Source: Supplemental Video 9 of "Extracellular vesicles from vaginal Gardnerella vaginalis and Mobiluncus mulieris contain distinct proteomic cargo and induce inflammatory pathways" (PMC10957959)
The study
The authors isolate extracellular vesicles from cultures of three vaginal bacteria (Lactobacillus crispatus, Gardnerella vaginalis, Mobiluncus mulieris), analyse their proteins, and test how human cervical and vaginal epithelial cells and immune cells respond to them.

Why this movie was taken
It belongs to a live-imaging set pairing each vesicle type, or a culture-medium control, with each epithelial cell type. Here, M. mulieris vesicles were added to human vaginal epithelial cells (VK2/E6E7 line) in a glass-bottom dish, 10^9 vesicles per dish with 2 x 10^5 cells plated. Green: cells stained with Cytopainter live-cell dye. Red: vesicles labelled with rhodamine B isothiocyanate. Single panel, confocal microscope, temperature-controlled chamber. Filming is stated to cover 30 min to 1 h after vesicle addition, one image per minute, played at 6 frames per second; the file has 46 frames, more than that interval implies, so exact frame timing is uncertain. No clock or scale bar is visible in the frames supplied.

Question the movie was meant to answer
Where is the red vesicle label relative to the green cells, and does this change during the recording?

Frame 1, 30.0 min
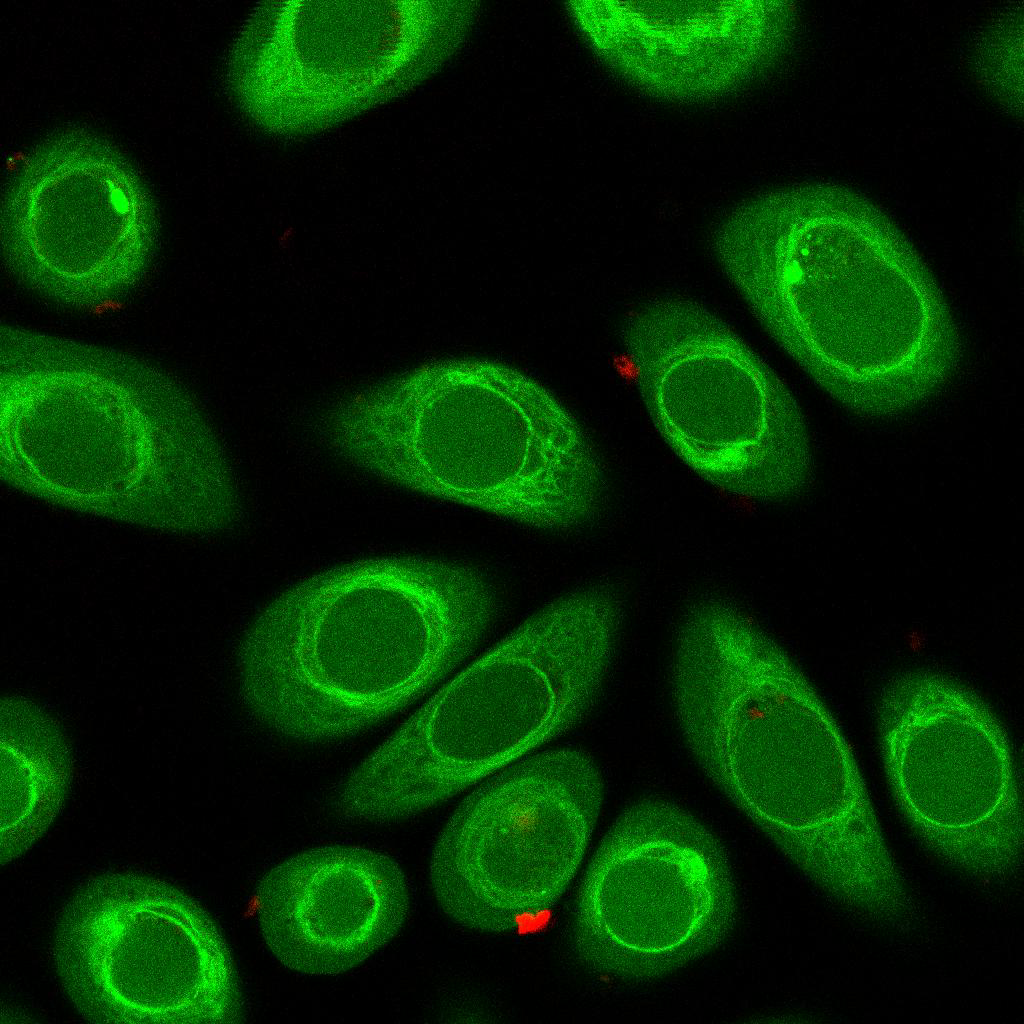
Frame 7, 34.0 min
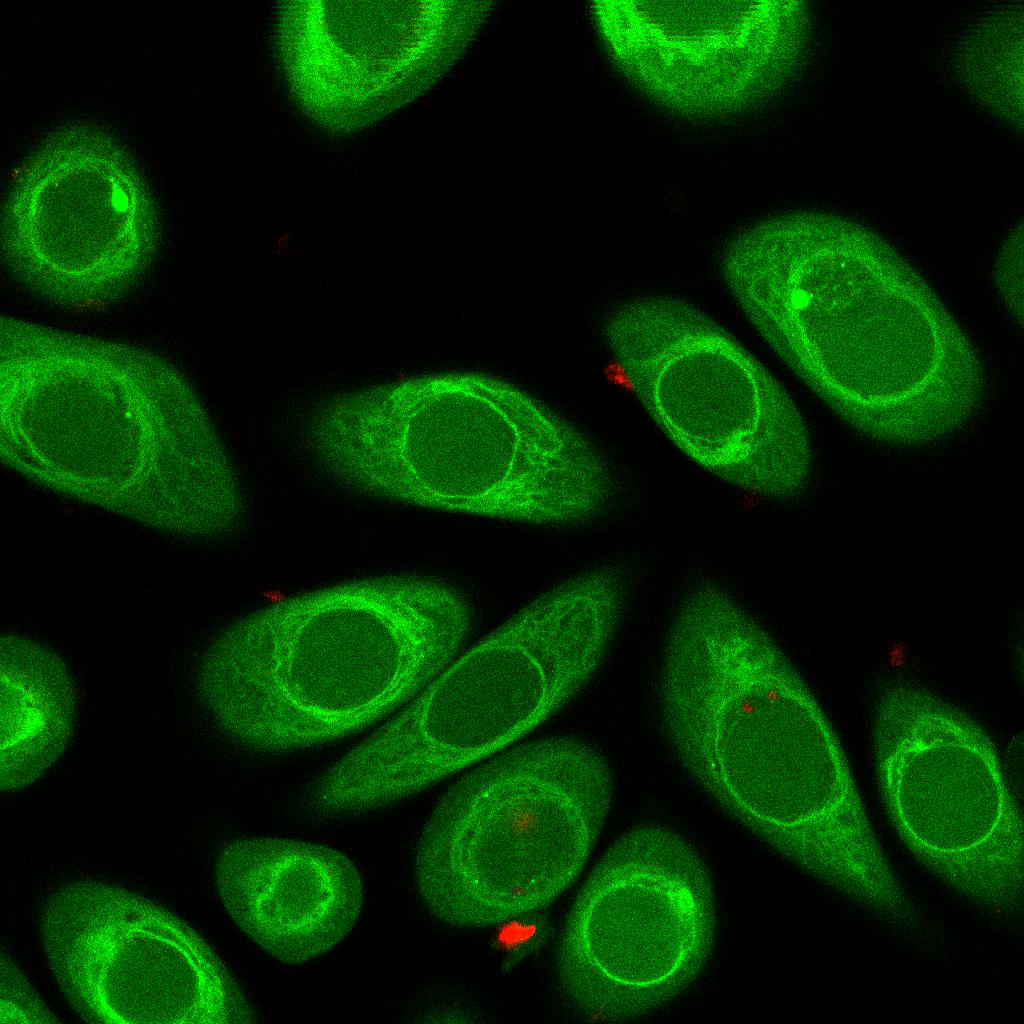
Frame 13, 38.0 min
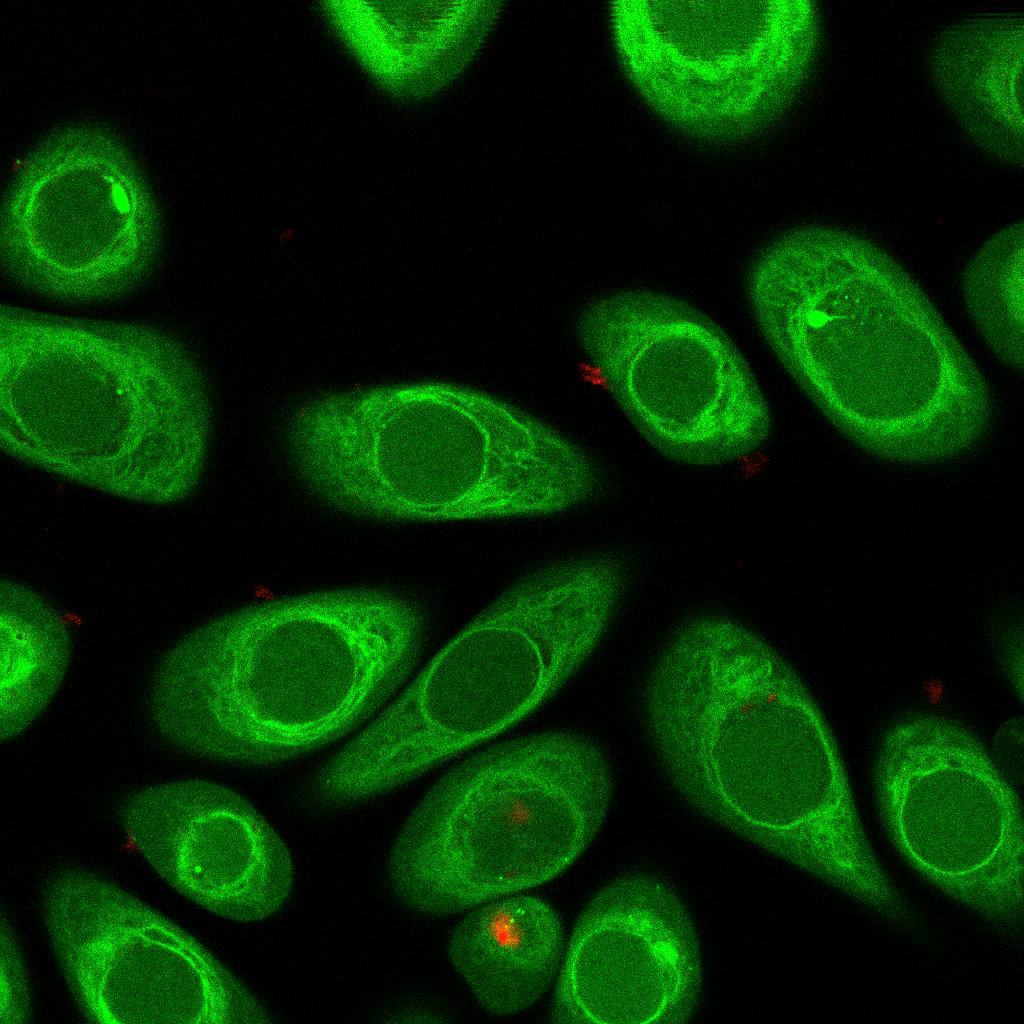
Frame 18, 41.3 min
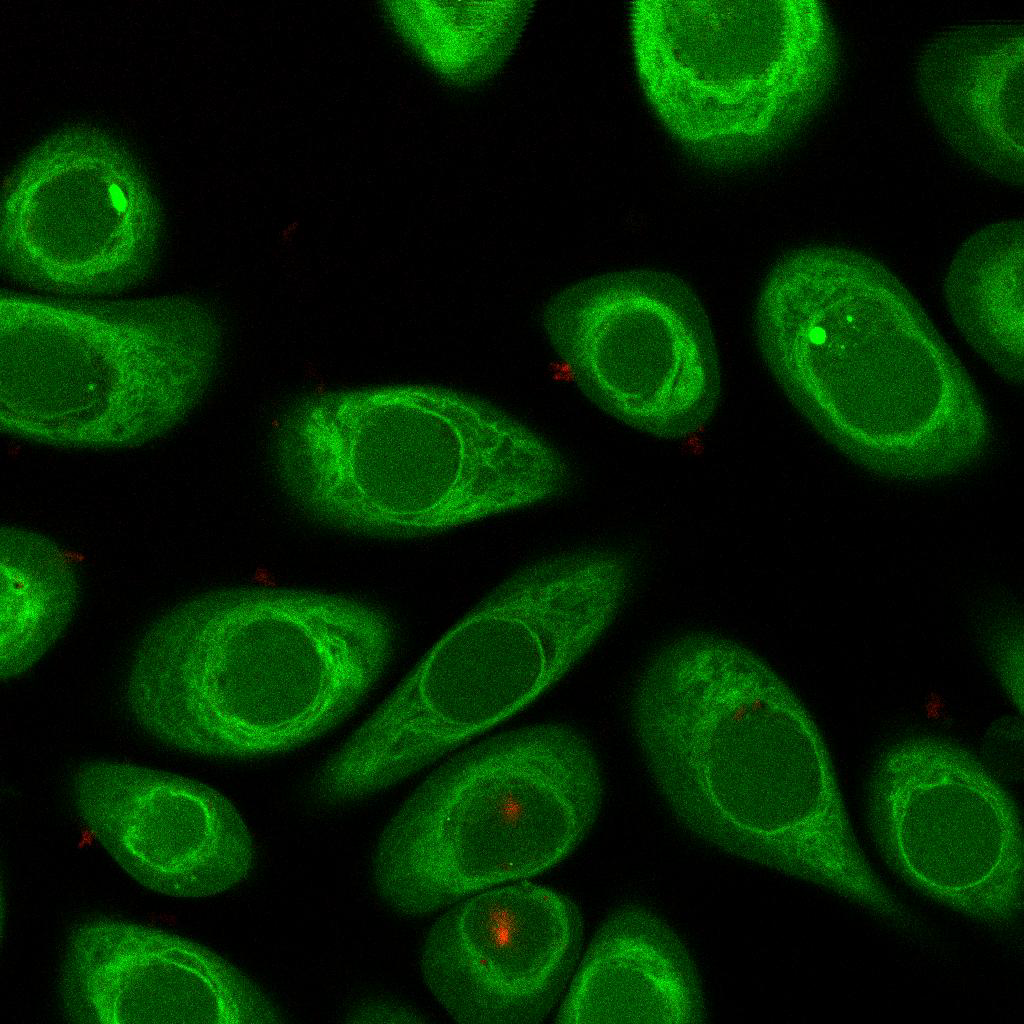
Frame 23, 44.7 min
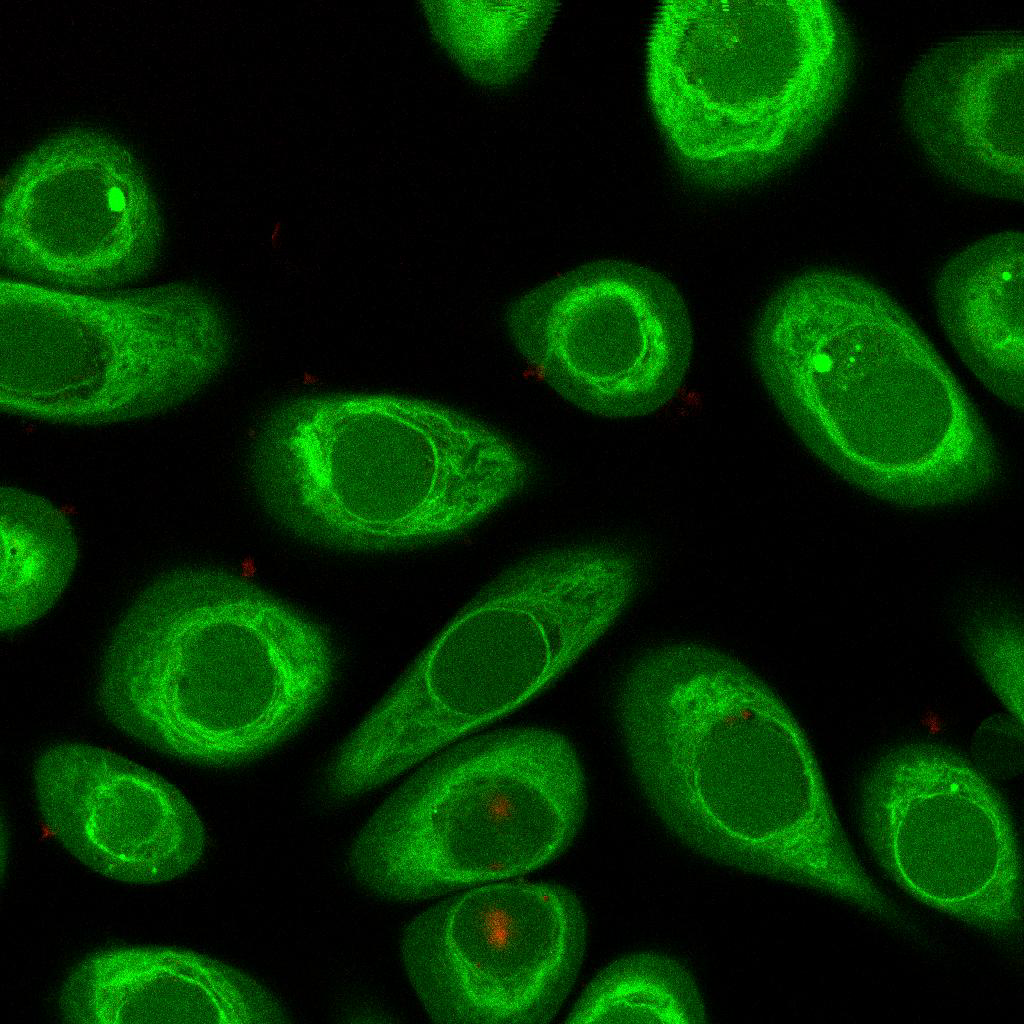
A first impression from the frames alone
A vesicle-label spot stays on the rim of a Cytopainter-free space that grows at the nuclear edge. Seen: label is at this nuclear edge from the first frame. From about 43 min a dark space beside it becomes larger, rounder and darker. One compact spot stays on its rim while the cell crawls, recoils its tail and reshapes. Known: bacterial vesicles can enter epithelial cells by endocytosis or macropinocytosis. Inference: this is probably an enlarging vacuole or endosome with cargo attached to its membrane rather than filling its lumen. Swelling by fusion, osmotic loading or impaired maturation would all fit. A surface pocket, or a vacuole rising into the plane, would look similar.

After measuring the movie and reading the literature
Vesicle label sits inside a widening perinuclear hole
In one vaginal epithelial cell, a speck of labelled bacterial vesicles lies off-centre in a round, dye-free pocket beside the nucleus whose visible cross-section widens during the movie, but a single optical plane cannot tell whether the pocket swells or slides into focus.

The decisive test, volume in z, cannot be run on these single-plane movies, so whether the compartment swells is left open. This is one event in one cell.

Epithelial cells are expected to carry engulfed bacterial vesicles in endosomes, many gathering near the nucleus. In the spindle-shaped cell two red spots lie at the nuclear edge from the start. Beside the right one a dye-poor space appears at frames 15-20, then widens and darkens: 0 px2 before, 64 at frame 20, 230 at frame 46, rho 0.985. Its final diameter is about 1.2-1.3 um if the supplementary scale bar applies. The label stays compact while the cell crawls and recoils its tail. It lies inside the outline, about half a radius off centre, and shifts from lower left to right between frames 42 and 45. A clump free in the lumen, or sliding on the wall, would fit; fixed attachment to the rim is not shown.

A simulated vacuole in the movie's own earlier pixels follows a similar depth and area path whether it swells from about 7 to 10 px radius or is a fixed 10 px sphere moving 0.6-0.7 um in depth. Against swelling: all 4 other nuclei sampled dim together around frame 18, as the hole appears; the sister label spot loses its dark surround; the disc-fit radius does not rise significantly; label brightness rises; the nuclear section shrinks late. For swelling: widening continues for over 20 frames after the field recovers, and the label stays sharp. I give section change slightly better odds.

Elsewhere, 0 of 5 movies show a steady labelled case. A G. vaginalis label-bearing pocket shrinks and returns in section, a direct warning about single planes; L. crispatus label occupies an irregular dark pocket. Of 9 unlabelled hole tracks over all six movies, 5 enlarge, and an unlabelled hole enters view beside a nucleus in the medium control. Enlargement therefore does not mark labelled holes, and no effect of vesicles is supported.

The paper reports perinuclear vesicles and endocytosis but, in the passages and uptake figures I read, no vacuole or growth. Nearest in print are bacterial vesicles in perinuclear endolysosomes; enlarged endosomes with eccentric cargo, large particle-bearing macropinosomes and nuclear-envelope endosomes are also known. What remains is a single live example of a known kind. Z-stacks with dextran and LAMP1, and counts in control dishes, would settle it.

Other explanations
1. Fixed-size vacuole changing section in the plane (about 45%). For: checks as above. Against: label sharp for 30 frames; widening outlasts the excursion.
2. Ordinary vacuole whose growth or movement has nothing to do with the label (a causal rival, not exclusive of the others; cannot be rejected). For: 9 unlabelled tracks, 5 enlarging; unlabelled holes in the medium control. Against mere overlay, but not against lack of cause: the label stays within the outline from frame 20 to 46 while both move over 100 px.
3. Surface pocket open to the medium, or material above the cell (about 10%). For: one plane only, no fluid marker. Against: green surrounds it in all late frames.
4. Nuclear-envelope herniation or invagination (about 5%). For: it sits at and slightly indents the nuclear outline. Against: it is dye-poor, on the cytoplasmic side of the rim.
5. Noise or display scaling (<2%). Against: rho 0.985; simulation host frames at the same site return 0 px2.

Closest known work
Nearest: PMC7015872 (opened): Bacteroides OMVs in Caco-2 cells and organoids reach LAMP1-positive late endosomes/lysosomes and large perinuclear vesicles. Same: bacterial vesicle cargo in perinuclear compartments. Left as new here: only a live view, in one VK2 cell, of a hole whose section widens around Mobiluncus label.
PMC11581322 (opened): massive polyomavirus entry enlarges Rab5/Rab7/LAMP1/dextran-positive endolysosomes; viral protein on part of the membrane, sometimes lumen. Same: eccentric cargo in an enlarged endosome. Differs: virus, many vacuoles, hours, markers.
PMC4973667 (opened): virus particles in exceptionally large live Rab5a compartments that gain particles by fusion. Differs: virus, HeLa.
PMC4579783 (opened): toxin-bearing endosomes at the nuclear envelope, slow, fusing, losing content. Same: position. Differs: purified toxin, no swelling to a clear vacuole.
PMC8069053 (opened): H. pylori OMVs enter AGS cells mainly by macropinocytosis/phagocytosis. Differs: they carry a vacuolating toxin; none is shown here.
PMC7563309, PMC5362417 (search result only); PMC6036113, PMC5724897 (search result only).

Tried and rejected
Disc fit for radius: no significant rise from frame 15 (rho 0.17), unstable before about frame 20 because it follows the nuclear boundary; reported as evidence against, not discarded. Depth-versus-area simulation: does not separate swelling from movement. Label gain by fusion: red intensity rises weakly (rho 0.34), but frames 4-14 were already at 842, so focus explains it equally. Hole tracks as frequencies between treatments: rejected; staining and display saturation differ, and SV3 gave no track although it has a visible irregular pocket.

